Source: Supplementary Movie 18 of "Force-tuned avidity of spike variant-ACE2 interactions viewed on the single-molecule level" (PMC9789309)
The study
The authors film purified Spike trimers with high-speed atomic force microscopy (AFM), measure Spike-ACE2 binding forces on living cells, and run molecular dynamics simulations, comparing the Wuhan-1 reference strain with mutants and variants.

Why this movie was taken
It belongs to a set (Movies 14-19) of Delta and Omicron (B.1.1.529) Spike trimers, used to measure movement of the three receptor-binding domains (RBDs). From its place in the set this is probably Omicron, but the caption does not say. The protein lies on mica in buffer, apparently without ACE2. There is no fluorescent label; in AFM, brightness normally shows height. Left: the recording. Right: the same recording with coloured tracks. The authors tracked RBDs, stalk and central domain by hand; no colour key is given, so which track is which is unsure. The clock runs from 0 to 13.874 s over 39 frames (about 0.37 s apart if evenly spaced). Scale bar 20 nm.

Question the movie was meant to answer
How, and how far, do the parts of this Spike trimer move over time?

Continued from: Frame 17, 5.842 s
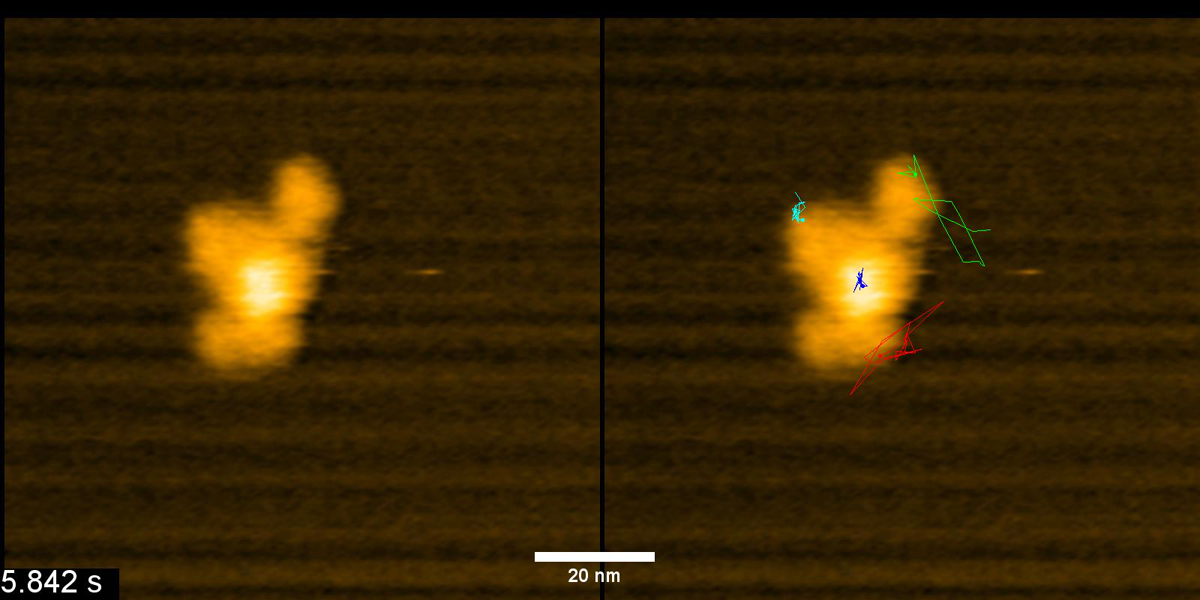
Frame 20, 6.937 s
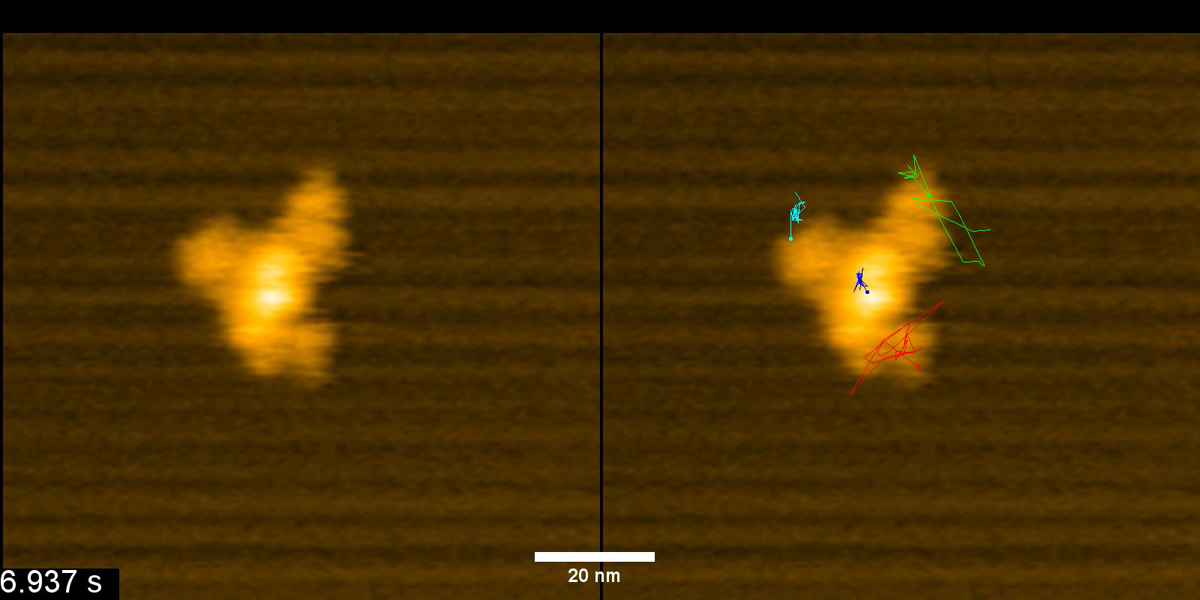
The trimer's loose lower part returns to the arm's side, reversing its excursion around the lower end. The firm foot turns ragged by 6.207 s and is gone by 6.572 s, when streaks fill the opposite flank. By 6.937 s a ragged knob has formed there, its tracked end about 15 nm from the core, close to its earlier 14.5 nm. This sequence favours the part having joined the foot on a flexible tether, though the lower lobe could itself have changed shape.

The upper lobe, until now the steadiest end, narrows into a distinct globule and begins to turn away from the arm, widening the cleft between them. Its end pivots about 3 nm around the core at nearly constant distance, so its mica contacts can probably give too.

The arm's smooth knob becomes a ragged, tapering extension broadly joined to the core, with little change in reach; its better anchoring was therefore brief. All three ends now look mobile around a persistent centre, as expected for thermal flexing, with tip pushing still possible.

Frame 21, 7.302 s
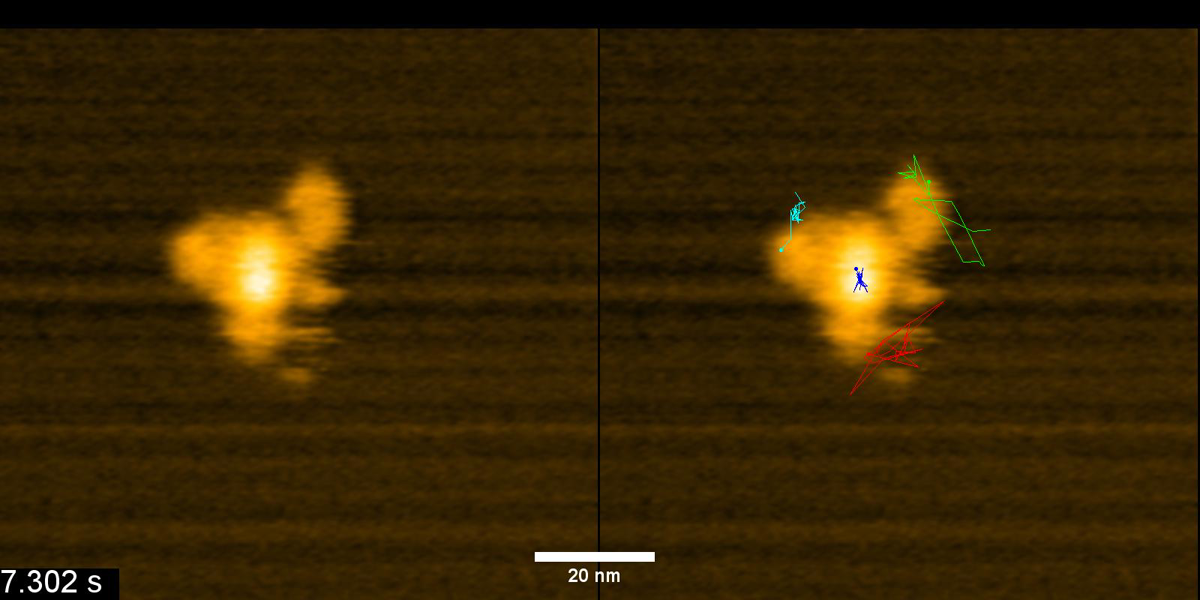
The trimer's loose lower part breaks free again, so the knob formed at 6.937 s was only a brief resting pose. It dissolves into horizontal streaks between a short spur beside the core and a faint patch below, leaving the lower lobe as a narrow, tapered end. Because AFM builds each frame line by line, one tethered domain moving between these spots could appear as all three pieces. The spur might instead belong to the arm's base.

The mobile arm gathers from a ragged extension into a smooth globule about 11 nm wide and 14 nm long, joined to the core by a thin, streaked bridge. It has repeatedly returned to this form, which favours a globular S1 portion on a flexible linker, probably held briefly by mica.

The upper lobe keeps turning away from the arm, by about 10 degrees more, and is now roughly 20 degrees from the direction it held until 5.842 s. Its outline fills the flank opposite the arm and leaves its old corner. The track's 6 nm shift relative to the core overstates this, because the core's marked point also jumped, but the swing is real. A second S1 arm has probably lost one mica contact and found another.

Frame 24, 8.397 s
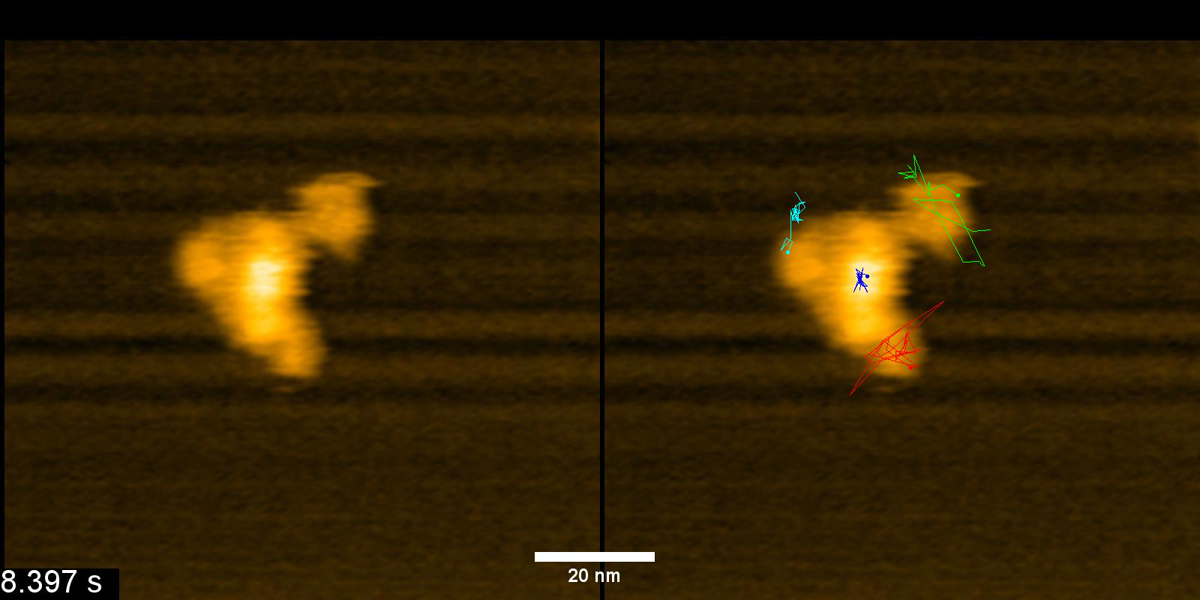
The trimer first blurs at the junction of arm and core, then opens into a clearer three-part pose. At 7.667 s the cleft between the mobile arm and the core fills with ragged material, but the arm still reaches about 19 nm, so this is probably a moving linker rather than a fold. The arm stands clear by 8.032 s, and at 8.397 s it is again a compact globule roughly 11 nm wide on a short, streaked bridge, its tracked end about 20 nm from the core.

The loose lower part settles last. The spur beside the core breaks into streaks, then disappears as the lower lobe gains a smooth, curved tail about 8 nm wide. The tail ends about where the faint patch lay relative to the core, supporting one tethered domain visiting several spots rather than a spur from the arm's base. Mica probably holds it briefly.

The upper lobe stays turned away from the arm through all three frames. Unlike the arm's fast swings, this is a lasting change of pose, so new mica contacts probably hold the lobe there.

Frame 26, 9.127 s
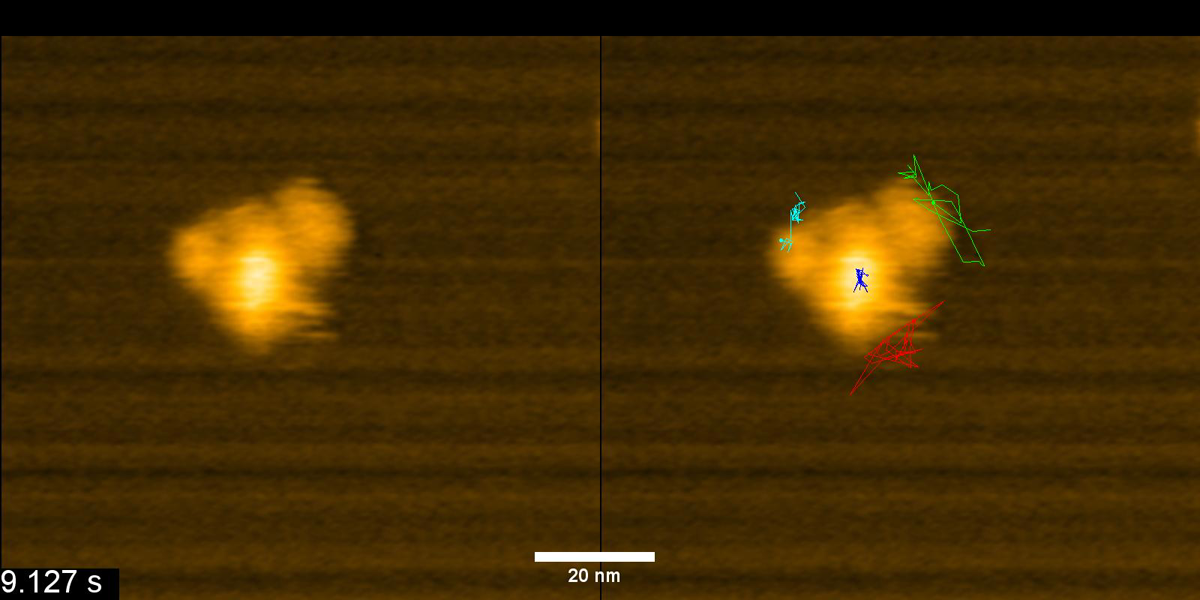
The trimer draws together as its mobile arm folds onto the core, as it did at 1.095 s and 3.651 s. This one takes two frames and includes a detour: by 8.762 s the globular arm has moved inward and turned some 15 degrees away from the upper lobe, with a notch still beneath it. By 9.127 s it has turned back and merged with the core into one broad shoulder. The arm's centre ends roughly 14 nm from the highest point, down from about 16 nm. This frame is somewhat softer, but the upper lobe remains distinct, so blur alone is unlikely to explain the closed cleft. The recurrence suggests that the folded pose is a weakly favoured one.

The loose lower part lets go over the same interval. Its smooth tail shortens to a blunt end, then gives way to streaks on the arm's side, leaving a tapered lower lobe. Any mica contact holding the tail was therefore brief, and tip pushing could have helped break it.

The upper lobe barely shifts, and its track stays near the displaced position.

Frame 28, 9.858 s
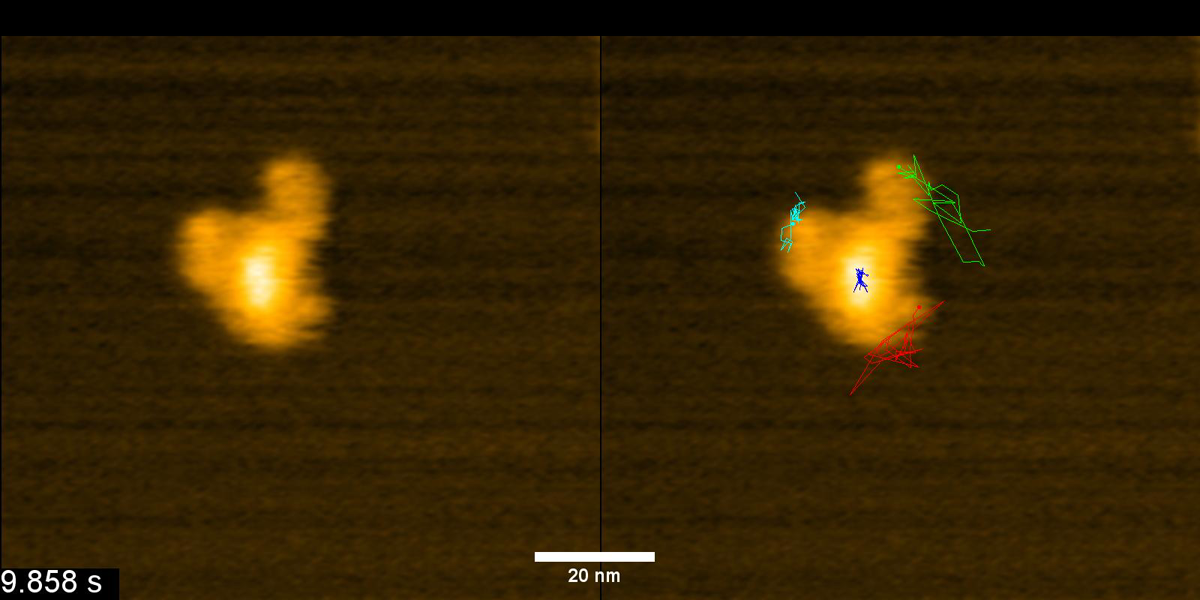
The trimer reopens as its mobile arm leaves the folded pose, extends, and then swings toward the upper lobe, so this compaction was also brief and reversible. At 9.493 s the arm is a slanted, ragged extension whose outermost streaks point away from the upper lobe, suggesting that its end was moving faster than the scan. In the next frame its tracked end moves about 12 nm and turns about 35 degrees, its largest step until now. By 9.858 s it has become a smooth finger about 10 nm wide, ending about 20 nm from the core, with a wide notch beside the upper lobe. Its track has clustered near this position before, so the pose is probably a recurring one, perhaps held by mica contacts.

The loose lower part first forms a short, ragged spur, then gathers into a blunt bulge on the lower lobe's arm side. It has probably folded against the lobe, though its frayed edge suggests it is not firmly held.

The upper lobe's track drifts partway back toward its original position, by about 2 nm, but the lobe's outline still points mostly away from the arm. Its change of pose therefore largely persists.

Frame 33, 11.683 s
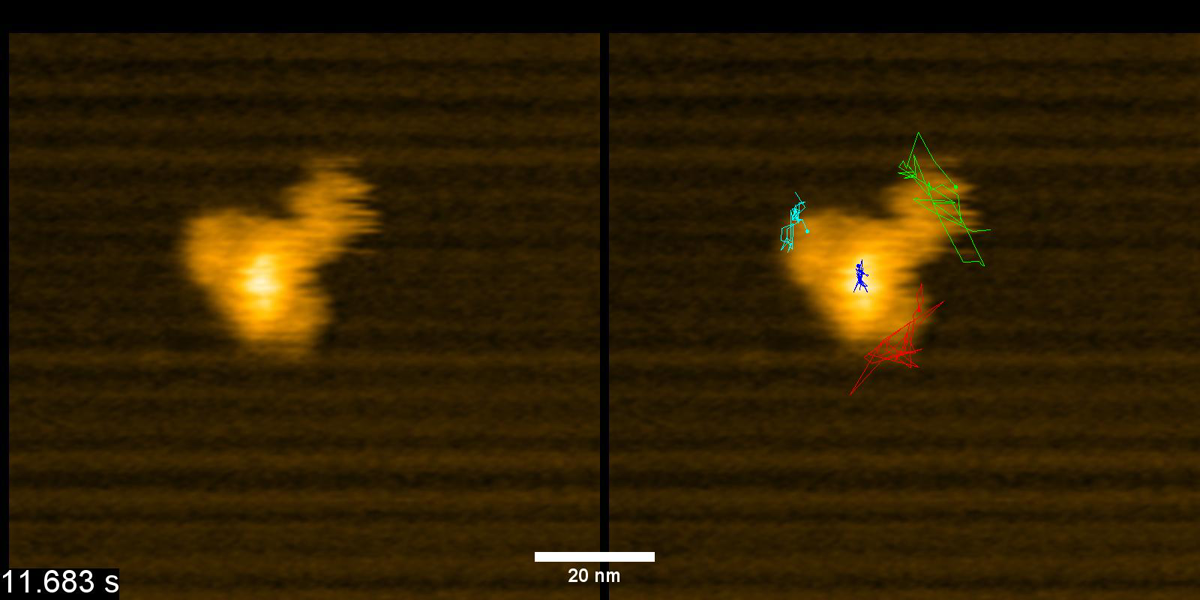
The trimer holds its mobile arm in one pose for about 0.7 s, then the arm breaks loose, stretches and swings away from the upper lobe. Until 10.588 s the arm is a smooth globule on a narrowing neck, which supports a brief mica contact. At 10.953 s it becomes a ragged chain reaching roughly 25 nm from the core, slightly beyond its starting reach, with its tracked end near 23 nm. Its outer knob, about 7 nm wide, is compatible with a single broadened S1 domain such as an RBD, although motion between scan lines could mimic a separate knob. The core's peak is streaked in the same frame, so tip disturbance may have contributed to the release. By 11.683 s the arm has turned nearly 30 degrees and drawn back to about 21 nm, still frayed and therefore unsettled.

The loose lower part juts out as a streaked spur at 10.588 s, then folds back, leaving a blunt lower lobe. The upper lobe blends into the core and turns about 10 degrees back toward the arm at 11.318 s, a partial reversal of its earlier swing. Its outline reach hardly changes, so the track's final 3 nm inward jump probably overstates its motion.

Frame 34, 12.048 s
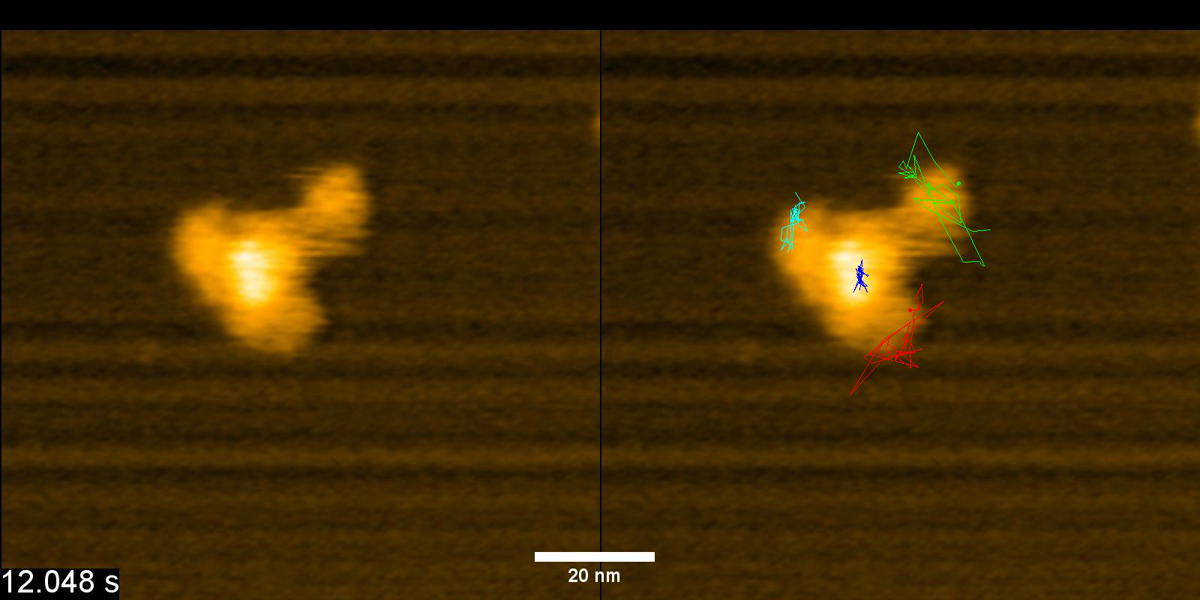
The mobile arm comes to rest in the direction it had just swung to. Its frayed outer part gathers into a smooth globule about 10 nm wide, whose centre shifts by only about 2 nm relative to the core once the whole-image shift is discounted. A broad bridge with a streaked lower flank still joins it to the core, so the connecting segment appears to be moving while the globule is held, probably by a new mica contact. This repeats the earlier pattern of release, swing and re-gathering, and again favours a globular S1 portion on a flexible linker.

The lower lobe loses its ragged end and becomes a smoother foot slanting slightly toward the arm's side; the loose part is not separately visible and is probably still folded against it. The upper lobe regains a shallow notch beside the core while its outer edge holds. This supports the view that its track's recent inward jump overstated its motion. The core's peak remains streaked, so tip disturbance cannot be dismissed.

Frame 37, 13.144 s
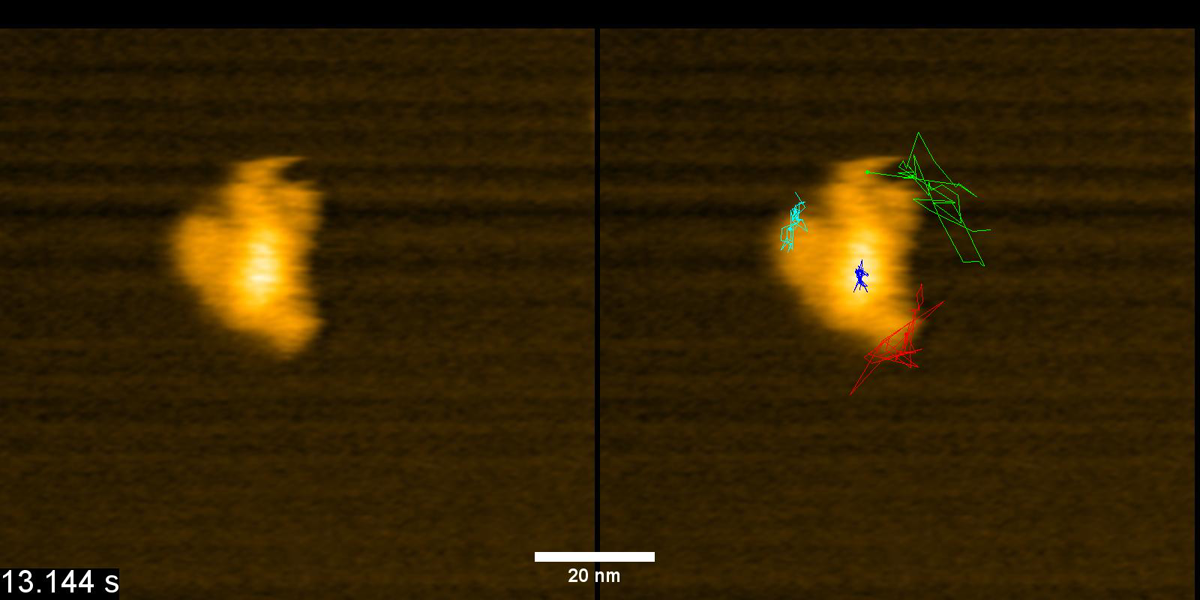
The trimer's mobile arm lets go of its resting place and swings toward the upper lobe, in the largest single-frame turn described so far. Until 12.778 s the arm stays a compact globule on a narrow neck, as expected for a brief mica contact, but streaks at its outer end then suggest that the contact is failing. By 13.144 s the arm has turned roughly 40 degrees, its tracked end moving about 15 nm while its reach falls from 23 to about 17 nm, so it retracts as it pivots. Its tracked end passes about 5 nm beyond its earlier limit on that side, widening its total arc to about 80 degrees, which fits a very flexible hinge.

The arm's forked, ragged end is probably one domain moving between scan lines. The upper lobe holds its place, while the lower lobe narrows and then forms a small spur, perhaps its loose part. Thermal release is plausible, though streaks across the core leave tip pushing possible.

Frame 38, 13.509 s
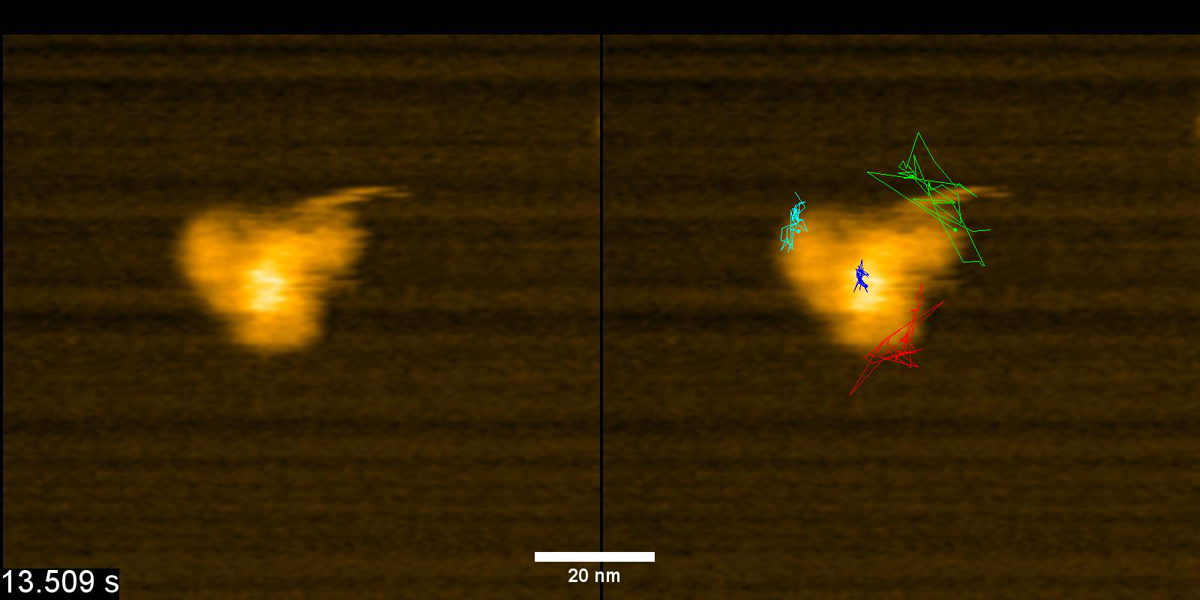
The trimer's mobile arm swings straight back, away from the upper lobe, so its extreme pose lasted no more than about one frame. Relative to the core, its tracked end moves roughly 16 nm and turns about 55 degrees, yet stays about 18 nm from the core. This even larger turn at nearly constant reach again fits a flexible hinge, and it brings the arm back to a sector it has visited before.

The arm is now a broad lobe, but a thin wisp leaves its outer edge and reaches about 28 nm from the core. Because the wisp spans only a few scan lines, it is probably the arm's end caught stretching or being dragged by the tip, rather than a stable extension. Further streaks beneath the arm suggest it has not settled.

The lower lobe loses its slanted spur and becomes a blunt foot about 14 nm wide, so the loose part has probably folded against it. With the arm gone from its side, the upper lobe rounds up behind a shallow dip but holds its place.

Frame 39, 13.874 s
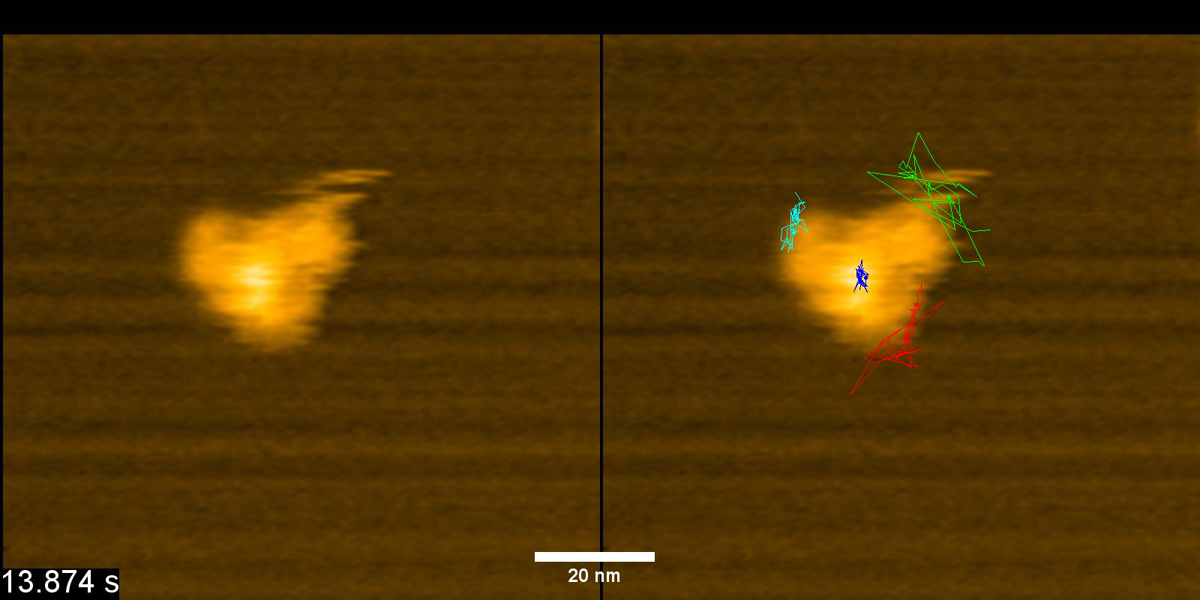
The trimer ends the recording with its mobile arm still in the sector it had swung back to, but its outermost part remains unsettled. The thin wisp again reaches about 27 nm from the core, turned only slightly toward the upper lobe, and now breaks into separate streaks. Because it recurs, a one-off tip drag looks less likely than I suggested; a slender end of the arm is probably moving between scan lines, though repeated dragging is possible.

The lower lobe changes from a blunt foot to a ragged taper, so its loose part has probably come free again. The upper lobe holds, with a slightly deeper notch beside the arm.

Over the whole movie, tracked positions span roughly 25 nm for the arm, 22 nm for the lower part, 10 nm for the upper lobe and 5 nm for the core, including image shift. Two weakly held parts thus flex quickly around a persistent centre, while the upper lobe made one slow swing that only partly reversed. All three ends are probably RBD-bearing S1 arms, but RBD "up" or "down" states are not identified here.

